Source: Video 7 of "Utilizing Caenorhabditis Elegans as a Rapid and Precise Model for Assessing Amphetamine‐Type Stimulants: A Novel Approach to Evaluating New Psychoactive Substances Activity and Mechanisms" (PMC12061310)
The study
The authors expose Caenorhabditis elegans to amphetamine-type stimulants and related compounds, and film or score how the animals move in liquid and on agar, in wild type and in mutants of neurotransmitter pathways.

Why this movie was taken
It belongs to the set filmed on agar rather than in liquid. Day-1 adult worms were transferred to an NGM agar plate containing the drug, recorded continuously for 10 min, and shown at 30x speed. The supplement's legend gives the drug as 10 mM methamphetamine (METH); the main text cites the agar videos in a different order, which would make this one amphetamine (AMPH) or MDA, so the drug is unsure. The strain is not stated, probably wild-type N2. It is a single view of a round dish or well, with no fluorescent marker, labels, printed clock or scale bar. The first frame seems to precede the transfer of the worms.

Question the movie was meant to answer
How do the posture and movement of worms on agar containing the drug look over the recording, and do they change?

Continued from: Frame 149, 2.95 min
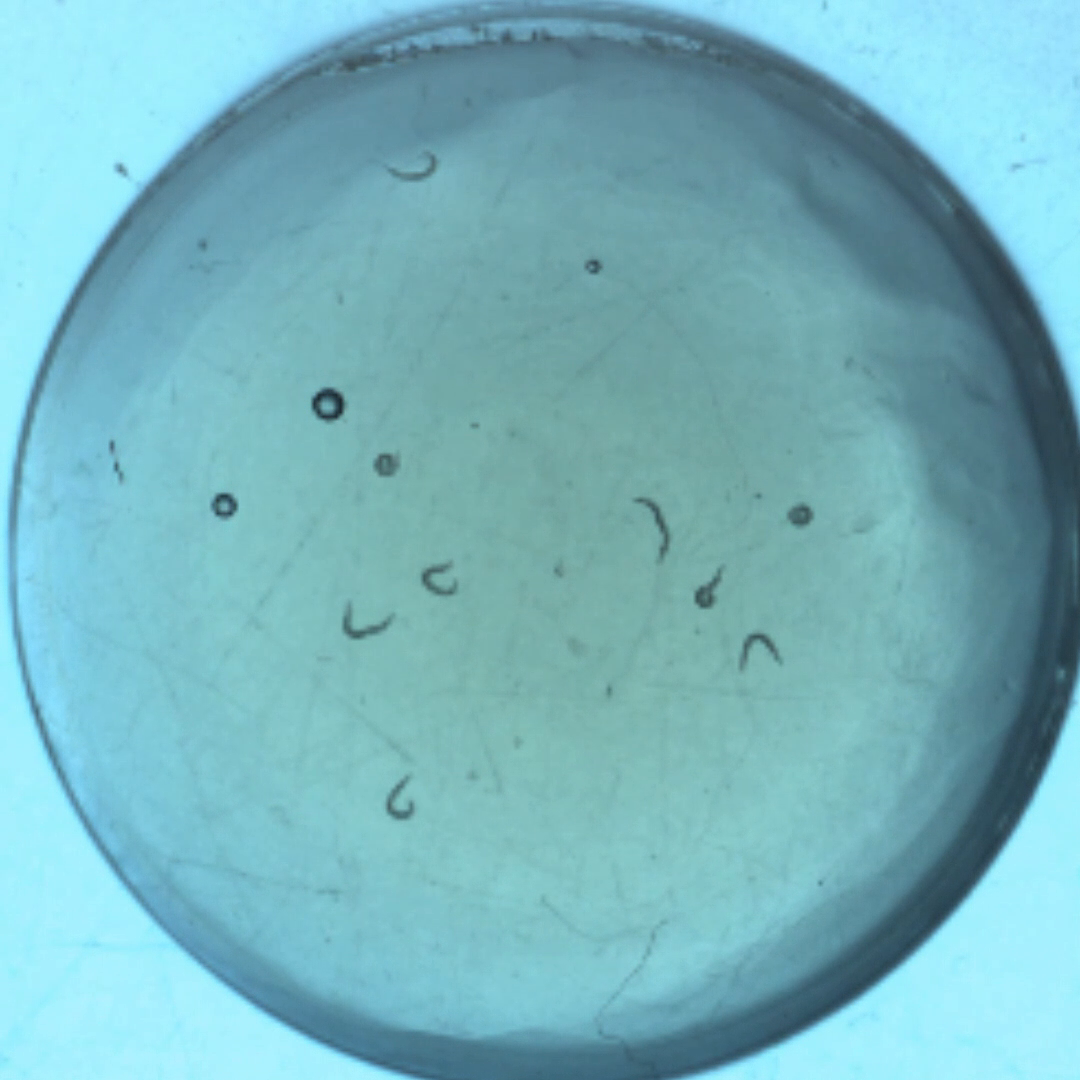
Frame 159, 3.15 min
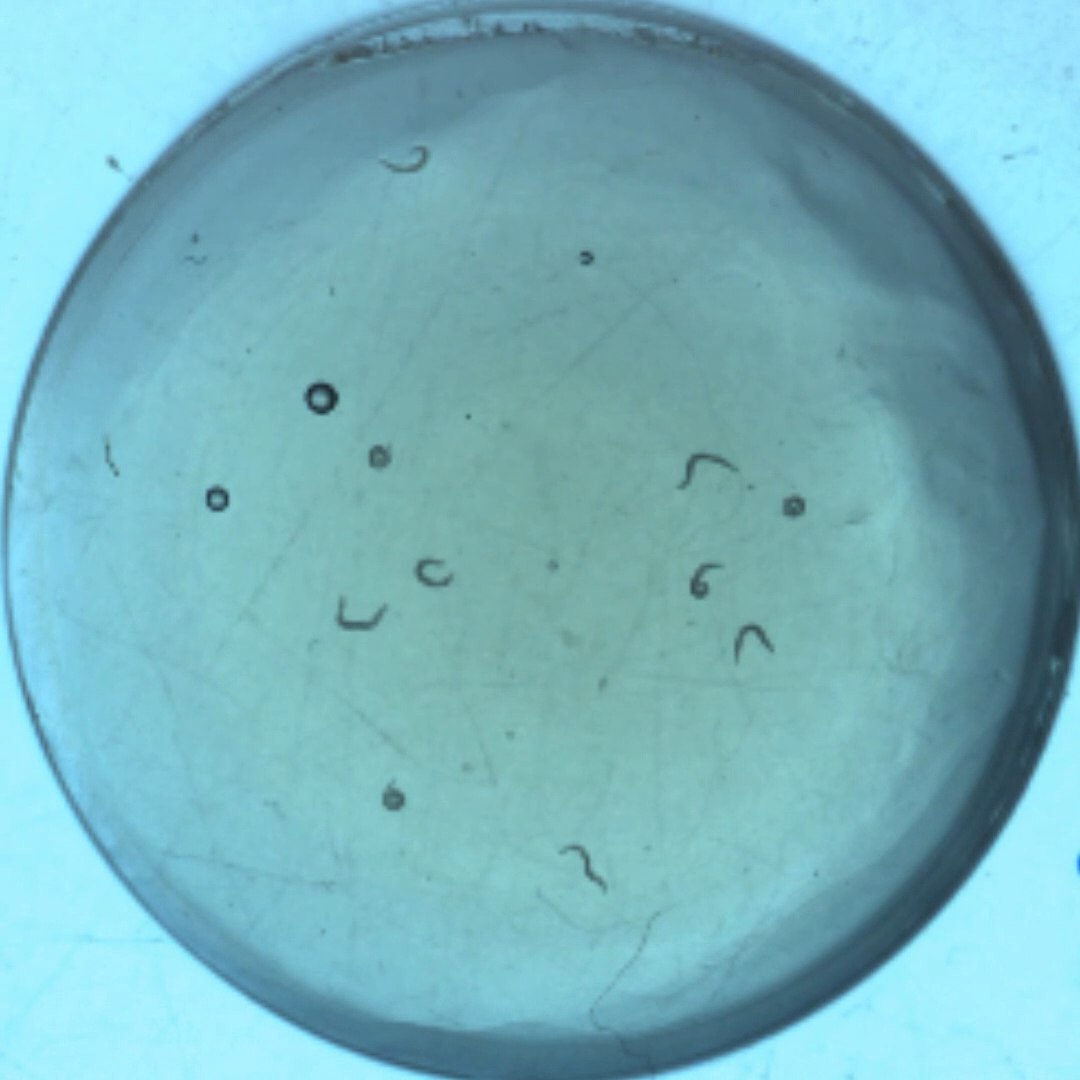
A worm whose motor output had fallen to small end flexes can probably still be roused to crawl. The adult in a broad arc had been cocking one end every few seconds before the pick touches it at 2.99 min. About a second later a worm lies there, slightly displaced, with a zigzag of alternating bends; it becomes an S, then a deep hook, and travels about three-quarters of a body length by 3.15 min. In other work, harsh touch drives command interneurons, so weak drive rather than muscle failure may explain its earlier inactivity. However, the pick could have swapped in a fresh worm: a tenth adult appears at 3.07 min, during its second visit, bending both ways but barely travelling.

The isolated coil closes by 2.99 min and stays closed for about 10 s, despite the pick's visits; this weakens the regular rhythm I proposed. The neighbouring coil still swings its free end to both sides. The first worm bends both ends the same way into a squared U, again favouring one side. The crawling larva keeps going and leaves a faint track behind it.

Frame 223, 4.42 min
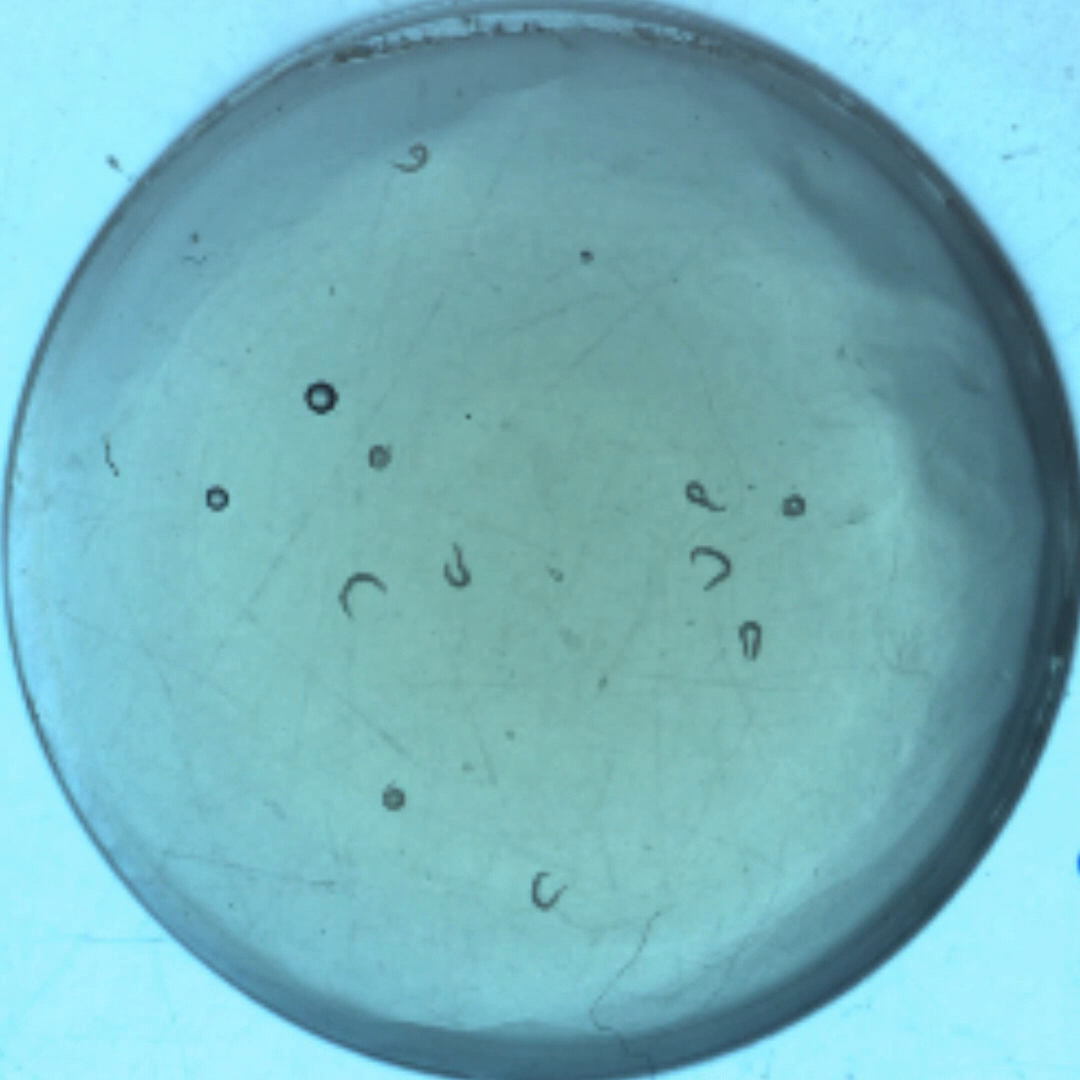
The motor circuits of all ten adults now favour one-sided bending, but in some this bias turns crawling into circling rather than stopping it. The first worm, bent into a C, begins to turn steadily round its own curve from about 3.9 min, always the same way. The third worm's coil loosens from 4.00 min, and by 4.42 it too sweeps round as an open hook. Their trunk waves and thrust thus survive; what fails is the balance that would straighten the path. No pick visits or new worms are seen, so this activity is spontaneous. In other work, excess dopamine signalling can make ethanol-treated worms circle (PMC7877767).

The tenth adult largely loses its opposing bend from about 3.57 min, half a minute after transfer, and narrows into a U. The worm at the touched site bends both ways at first, then forms a U by 3.78 min and a loop with one free end by 4.42. The ninth's arch closes into a hairpin, and the eighth loops, opens and hooks again. The sixth instead rolls up from one end, slowly and without reversal. Three adults stay coiled.

None of the ten adults shows sustained crawling, yet the second larva crawled on until about 3.9 min, so the surface permits it. Without an untreated control, the drug remains the likely cause, not a proven one.

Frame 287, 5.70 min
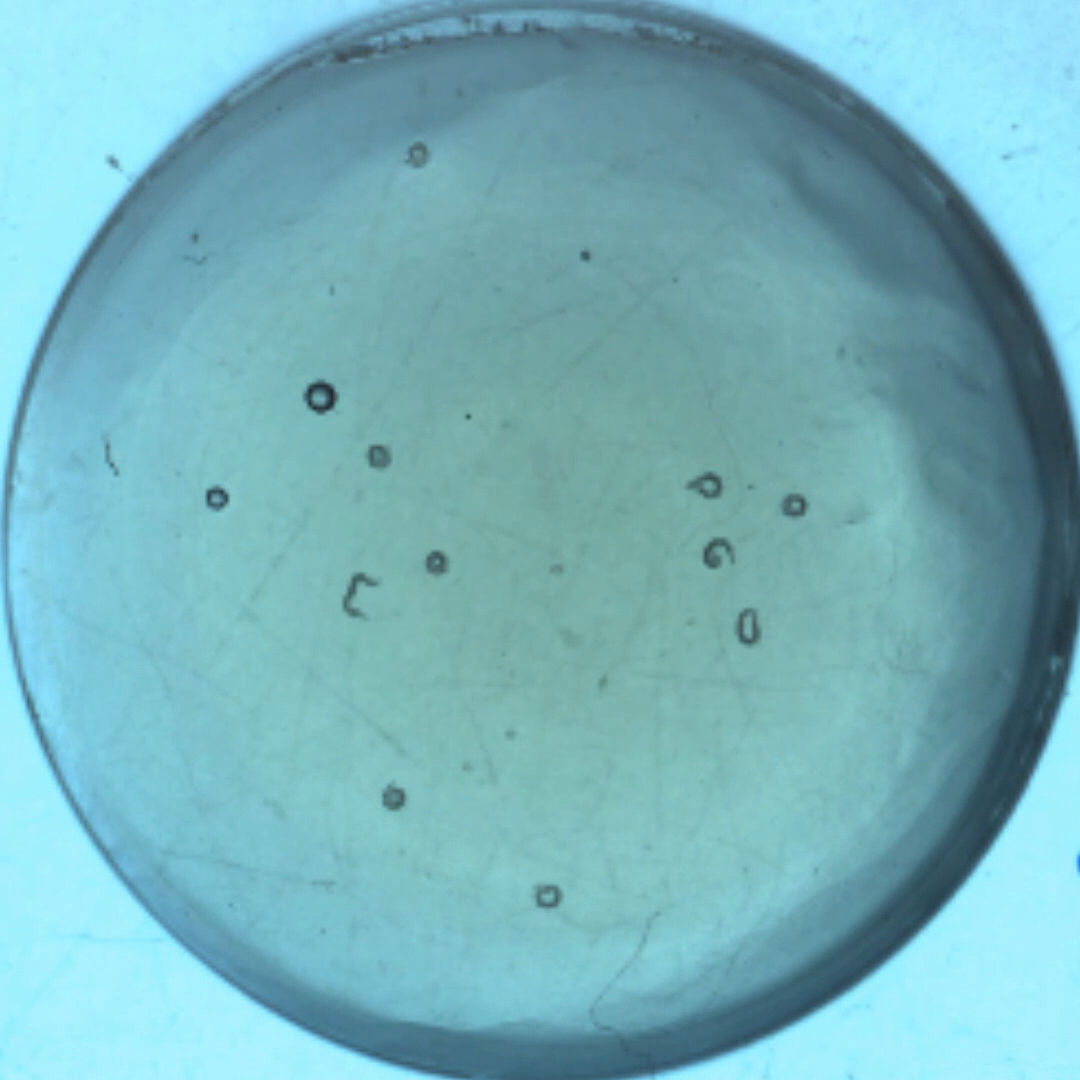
The population's motor output is shifting from loose one-sided bends toward closed coils, while two adults circle in place. Three adults were compactly coiled at 4.42 min; by 5.70 min six are, and only the first worm is still broadly open. Its bends keep passing along a C-shaped body, so it turns once round its own curve about every 70 s, its centre tracing a loop only about a third of a body length across. The third worm circles faster, roughly once every 15–20 s, passing through C, V and S shapes, until it winds up again from about 5.36 min. The waves still push, but the persistent curve sends them nowhere.

The eighth adult loops and opens several times, closes to a ring by 4.84 min, tightens by 5.06 and holds for about 40 s. The tenth fluctuates between C and U for over a minute before closing. The sixth finishes its slow roll-up at about 4.9 min and stays closed. The looped adult beside the third opens to a C and recloses.

Unequal drug entry could explain these different rates, and accumulating drug probably strengthens the bias, perhaps through weaker inhibition of muscle on one side. The first probable larva also flexes, then contracts to a dot by 5.28 min.

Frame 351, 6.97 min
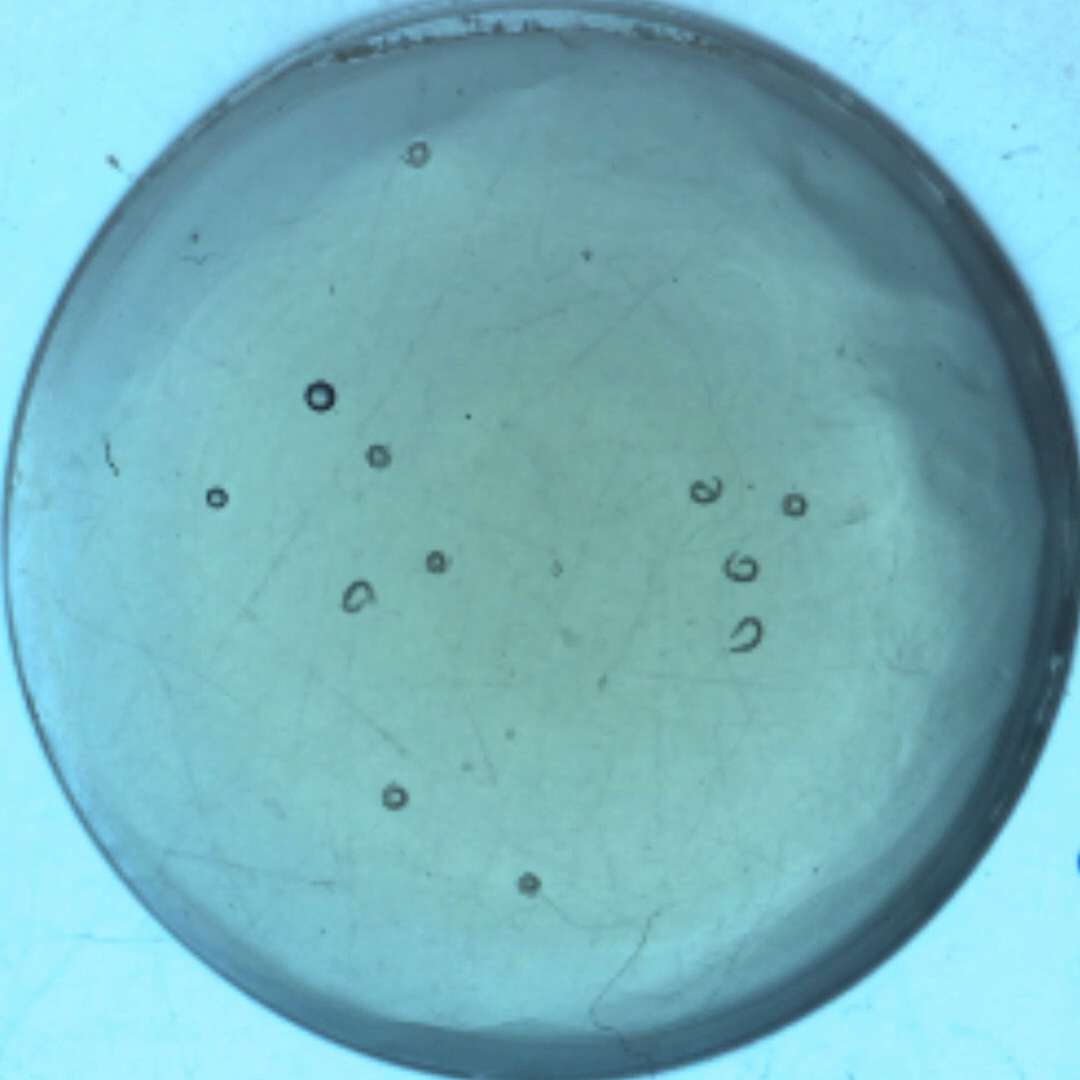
The motor circuits stay trapped in one-sided bending, but the drift toward compact coils has levelled off: six adults are tightly wound at both ends of this interval. Five keep their coils in every sample for about 76 s. Flaccid muscle would not wind itself up, so sustained, unequal tone is likely, although a thin water film could help hold touching body parts together. The sixth of these coils stretches out one end at 5.80 min, lies as a U until about 6.05, closes, opens again near 6.4 and is fully rewound by 6.55.

The first worm keeps circling, but ever more tightly, its C narrowing to a loop by 6.97 min: propulsion persists while the curve deepens. Its closing is offset by the lowest adult of the right-hand group, whose long-held ring opens to a C by 6.75. My suggestion that accumulating drug keeps strengthening the bias is therefore too simple. The middle adult of that group, the third worm, resumes turning round itself as hook, coil and C after about 6.3 min, while the upper one's free end swings round its loop. Activity persists, but nobody sustains crawling. The probable larva also reopens slightly at 6.97 min.

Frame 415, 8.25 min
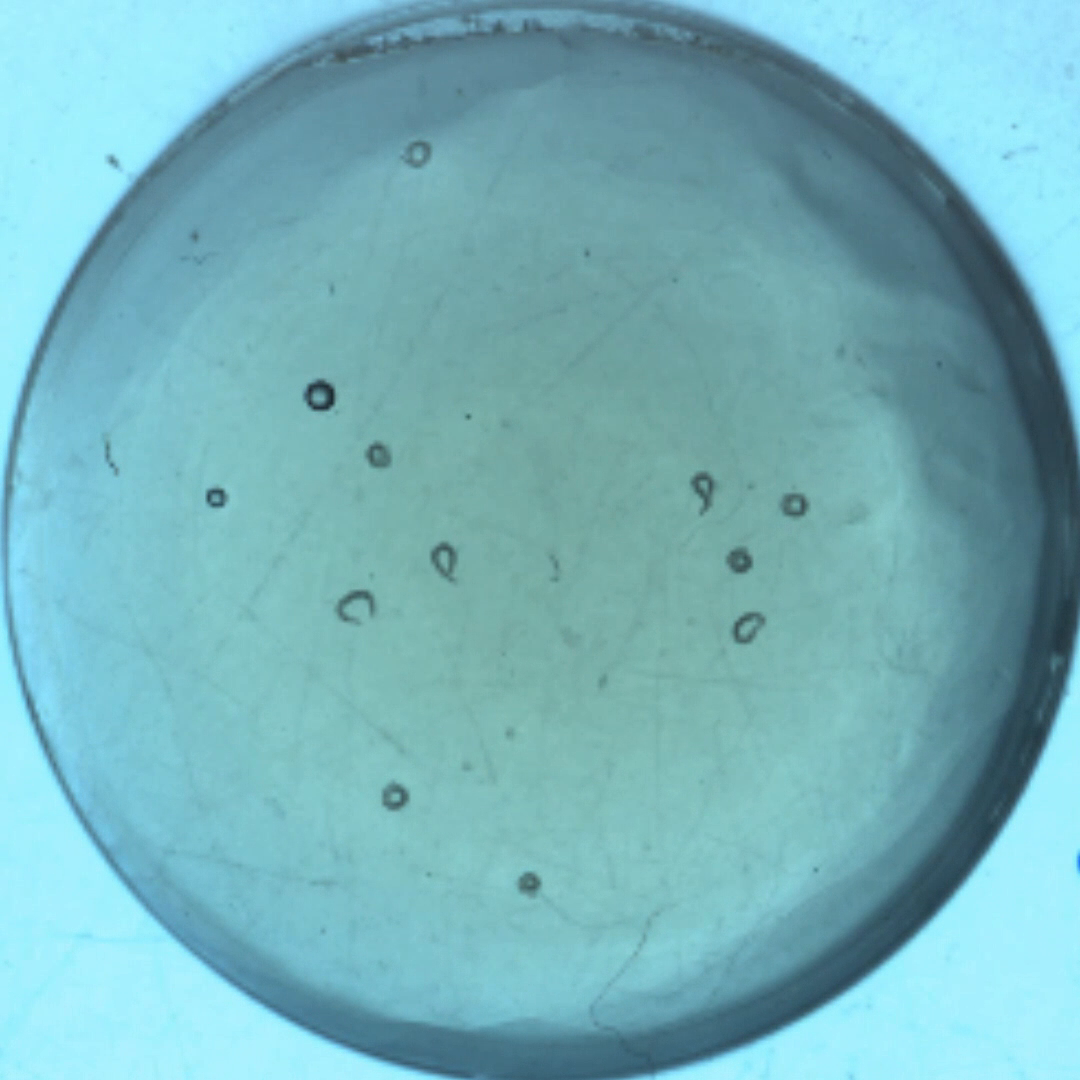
The population has settled into a balance rather than a common end point: adults still pass in and out of coils while the total stays at six. The coiled eighth adult, left of the larva, stays wound until about 7.5 min, then uncoils within about two seconds and by 7.55 lies as an extended S, shifted by about a quarter of a body length. It then flips repeatedly between S shapes and loops, the loop forming first at one end and then at the other about every 4–5 s. Bends thus run the length of a body that had been wound for more than two minutes, yet each becomes too deep and closes on itself, so it moves little. The third worm, the middle adult of the right-hand group, does the opposite, winding into a compact ball by 8.03. The bias toward one side probably fluctuates.

The first worm, lower left, bends both ways at 7.61 while still turning round itself, then returns to a ring and a C, so recovery again fails to become crawling. Five adults stay closed throughout. The probable larva uncurls by about 8.1 min, so its contraction was reversible too.

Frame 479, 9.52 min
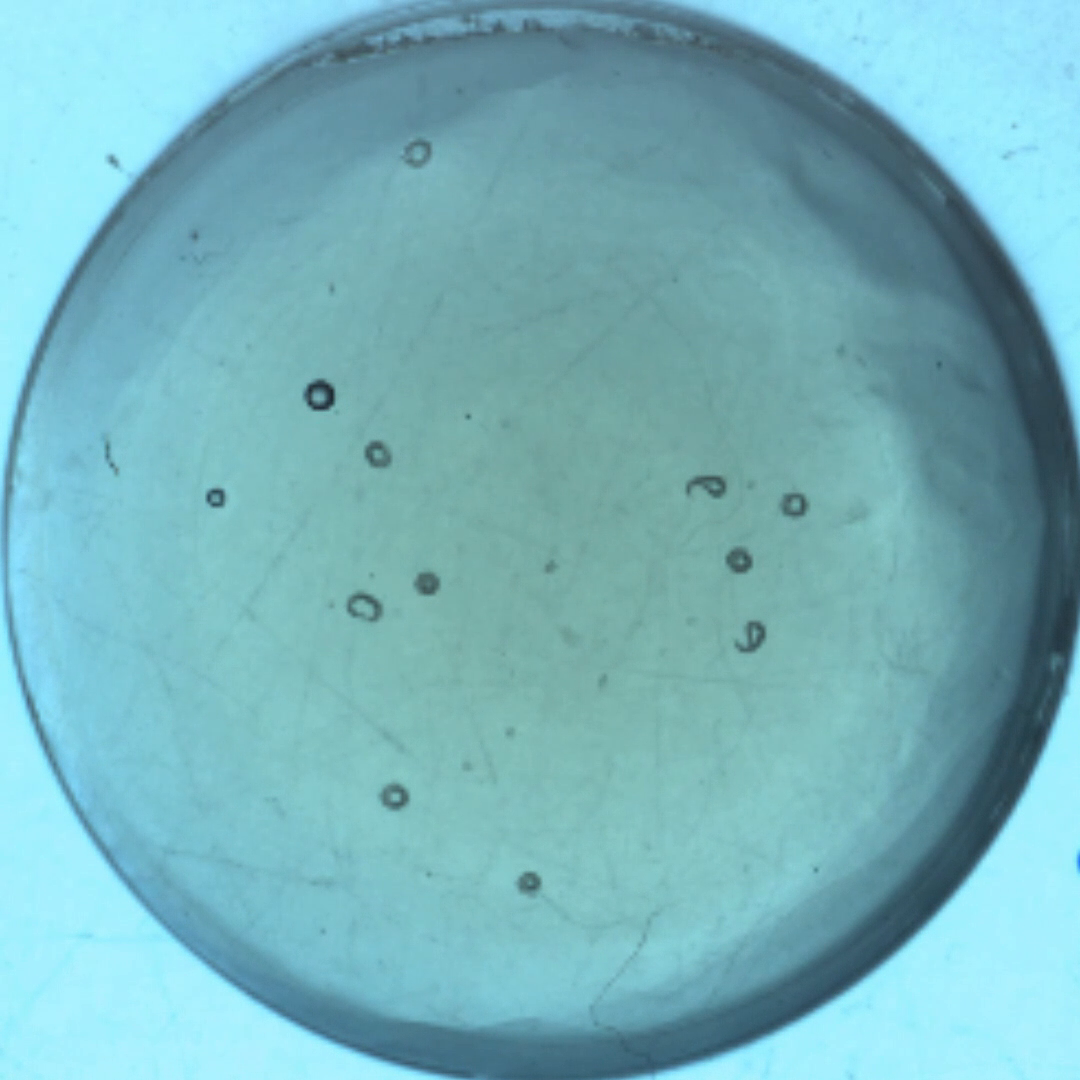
The adults still alternate in bending direction even after more than six minutes on the drug, but the one-sided bias keeps reclaiming them. The eighth adult, left of the larva, shows two full cycles. It first flips between loops at its two ends, winds up from one end from about 8.55 min and is nearly a ball at 8.75. It then reopens, pays out a wavy half by 8.88 and stretches into an open arch and S by 9.02. Bends to both sides continue until 9.14, then one end winds again and the whole body is a compact ball by 9.42, about a third of a body length from its start. Its muscles can thus relax along most of the body, so the likely fault is unstable balance in motor drive. The first worm also bends both ways at 8.88 and keeps circling, then closes to a near-ring.

That makes seven tight coils, so six was not a fixed balance point, although one extra may be fluctuation. The other six stay wound throughout. The upper right-hand adult swings its free end about 90 degrees, while the lowest opens from ring to hook. The probable larva contracts again by about 8.5 min, reopening only slightly. None crawls away, so near the recording's end posture still changes but net travel has not returned.

